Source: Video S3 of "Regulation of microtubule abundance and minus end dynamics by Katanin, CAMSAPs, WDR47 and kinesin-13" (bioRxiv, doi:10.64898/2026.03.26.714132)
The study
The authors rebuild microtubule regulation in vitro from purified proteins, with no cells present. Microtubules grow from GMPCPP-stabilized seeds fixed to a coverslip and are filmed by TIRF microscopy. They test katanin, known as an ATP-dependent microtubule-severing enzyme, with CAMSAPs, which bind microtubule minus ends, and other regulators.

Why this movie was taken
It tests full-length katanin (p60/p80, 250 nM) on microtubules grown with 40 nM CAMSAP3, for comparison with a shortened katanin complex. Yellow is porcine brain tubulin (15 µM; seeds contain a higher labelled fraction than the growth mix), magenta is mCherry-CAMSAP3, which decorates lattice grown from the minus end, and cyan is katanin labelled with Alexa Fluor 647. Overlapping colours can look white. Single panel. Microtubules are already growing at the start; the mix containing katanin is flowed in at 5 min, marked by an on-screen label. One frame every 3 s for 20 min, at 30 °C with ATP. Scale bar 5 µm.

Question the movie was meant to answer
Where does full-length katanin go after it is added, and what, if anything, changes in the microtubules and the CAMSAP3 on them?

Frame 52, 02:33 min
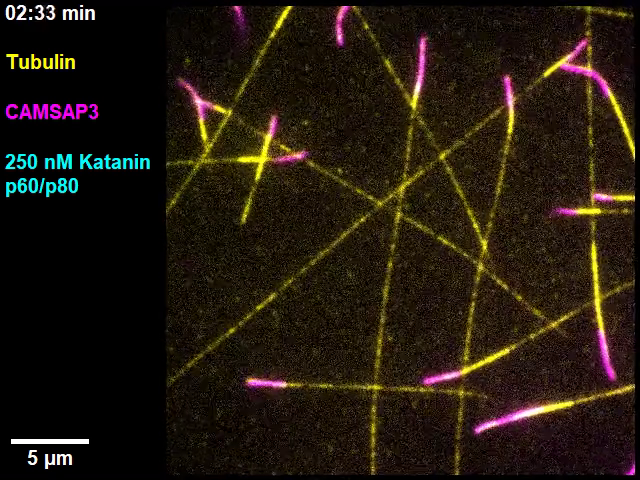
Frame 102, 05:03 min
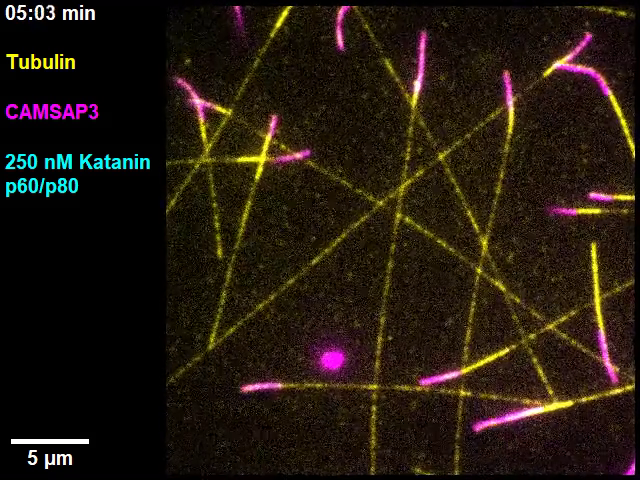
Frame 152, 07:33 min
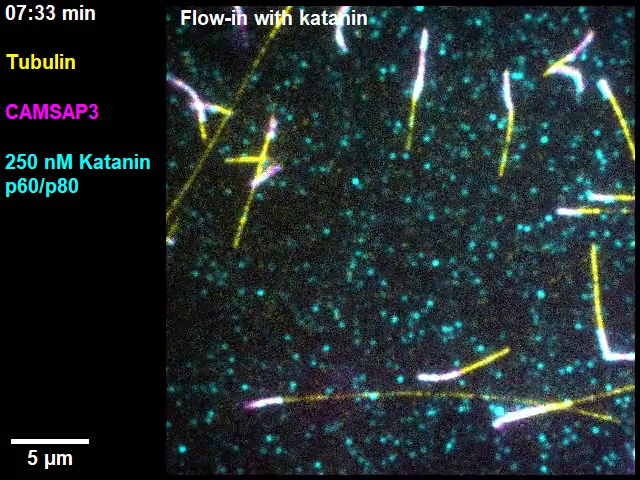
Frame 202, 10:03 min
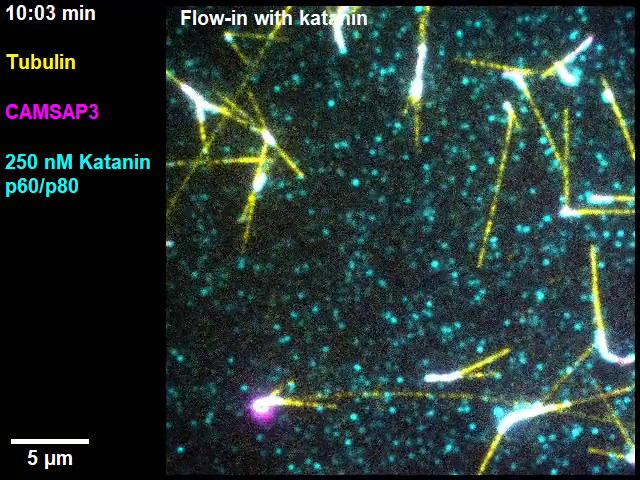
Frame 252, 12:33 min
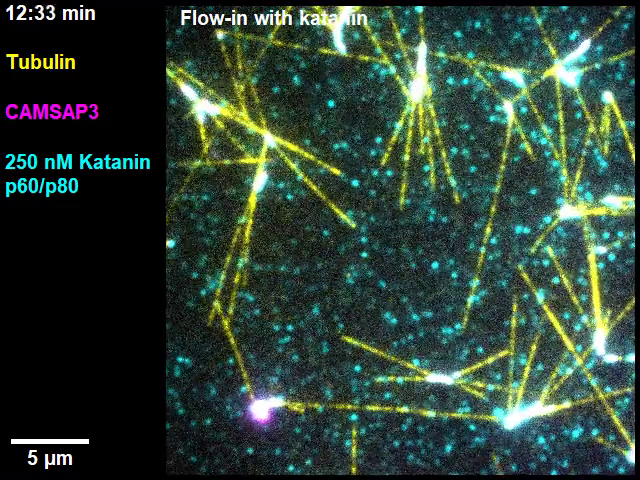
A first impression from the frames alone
The most curved CAMSAP3 stretch is cut first, while its straight neighbour takes up katanin more slowly and stays continuous. The curved stretch was already bent at 00:00, so katanin did not create its curvature. It looks strongly katanin-rich by about 06:51 and gives the first clearly resolved break at about 06:57–07:06. The straight stretch next to it, in the same flow and illumination, still looks CAMSAP3-dominant at 07:24–08:33 and shows no gap. The only other early shape failure is the fold in the hooked stretch. Inference: bent or glass-free CAMSAP3 lattice may load katanin faster or need fewer tubulin removals to fail, so lattice strain could select cutting sites. Local CAMSAP3 density, better access away from glass, or chance in a very small sample could also explain it.

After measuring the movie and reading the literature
Bent CAMSAP3 stretch cut early, but curvature unproven
In one movie the most bent CAMSAP3-coated microtubule end gives the first lasting, clearly resolved gap after katanin is added, but across 13 traced ends katanin loading did not follow how bent they were, and cutting time showed no significant link to bending in the small sample available.

The test the claim needs, many stretches of the same condition compared at matched CAMSAP3 density, cannot be done with this one merged movie. The weaker tests that can be done do not support it.

Katanin was washed over microtubules whose minus ends carried long CAMSAP3-coated stretches. The first reader noticed that the most bent stretch was cut first while its straight neighbour loaded katanin slowly and stayed whole, and suggested that strain selects cutting sites.

That one pair is as described. The bent stretch was curved before katanin arrived, turning about 48 degrees, the most of 14 traced. It gained about three times as much katanin signal as its neighbour and opened a lasting gap in its bend at about 07:03-07:06. The neighbour had no clear gap by frame 204.

The rule does not extend to the field. Of three strongly curved stretches, only this one broke early. One at the upper left lasted until about frame 179; one at the top showed no gap by frame 204, though the label partly hides it. Nearly straight stretches failed at about frames 144-148 and 160, and another lost its outer tail at frame 129, possibly by folding or landing. The mildly bent 'hooked' stretch folded at frames 137-138 and then stayed continuous at its kink until about frame 205.

Across 13 stretches, katanin gain was unrelated to bending (rho about 0) and followed initial CAMSAP3 signal (rho 0.73-0.79), though uneven illumination may inflate the latter. Break time was not significantly related to bending in any version: rho +0.14, -0.20 and -0.40 (p=0.16) here, and -0.27 for seven stretches in Video S2 with shortened katanin, where the most curved was joint first. Three of these four lean the reader's way, so a modest strain effect remains possible.

Seen: uptake follows CAMSAP3 signal, and two of three strongly curved stretches are late. Untested: cause. I infer that abundant CAMSAP3, loose attachment and chance made this stretch early, but measured mobility did not predict break time, which counts against attachment as a general explanation. Some stretches sharpen or fold after katanin binds and before separating.

The paper shows this field (Fig. 3D) and reports fragmentation, but nothing on curvature in the passages and figures examined. Katanin's affinity for damaged lattice is known, and CAMSAP3's D2 region can deform microtubules without katanin. Nothing new is established.

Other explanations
1. Strain speeds rupture once katanin is loaded. For: A's gap is in its bend; weak trends of the expected sign in 3 of 4 tests. Against: J and N late (2 of 3 strongly curved), D's sharp kink continuous for about 200 s (f138-205), no test significant. A direct test (matched CAMSAP3 density, imposed bending) cannot be run here. About 17%.
2. Curved lattice recruits katanin faster. For: A has the highest gain of 13. Against: rho about 0 across 13; within A at f116-124 the bend (green 150-184) was not ahead of the straighter distal part (190-239), though the distal tip crosses B's seed, which adds yellow signal there. About 4%.
3. Katanin makes or sharpens bends. True alongside the others for A's late sharpening (turning concentrates near x=594 at f135-138), D's fold and some S2 stretches; false for A's original arc, which predates katanin.
4. Surface-stuck stretches are cut but the gap stays unresolved. Possible for B, J, K and L; untested.
5. Display artefact. White means all colours saturate, so 'CAMSAP3-dominant' is qualitative; A's gap is real. Rivals 4, 5 and unknown causes share the remaining 9%.

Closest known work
Nearest opened: PMC10095862 (opened in part), a review stating that katanin has strong affinity for damaged lattice in vitro (citing Davis 2002 and Diaz-Valencia 2011) and that local lattice deformation may mark plant crossovers. Same: deformed or defective lattice as a cutting landmark. Differs: defects and crossovers, no CAMSAP3, no smooth curvature.
PMC9998277 (opened in part): the CAMSAP3 D2 region prefers expanded lattice, and 4 uM D2 severely deformed initially straight microtubules. Same: CAMSAP3-bound lattice bending without katanin. Differs: no katanin, no cutting.
PMC7280784 (opening seen only): defects from mechanical stress or severing enzymes can be repaired.
PMC1302079 (Davis 2002): not available in the open collection.
From memory, not found in checks: a 2021 JCB paper on WDR62 preferring curved segments and helping katanin; a lead only.
Left as new: nothing established; a curvature effect on CAMSAP3 lattice remains an untested idea.

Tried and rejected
Additive unmixing for katanin (saturates, so underestimates on bright stretches) was replaced by green gain relative to f103. M was excluded because it shifted at flow-in and its later traces failed. Jitter as an alternative predictor: no relation (rho -0.05). First accumulation of katanin in A's bend: not seen. An eighth S2 stretch could not be traced. A drift check for f128-129 was not completed, but neighbouring stretch F and the glass spots keep their places. Not run: partial correlation controlling CAMSAP3 density or illumination; CAMSAP3 signal versus break time; blinded break scoring.

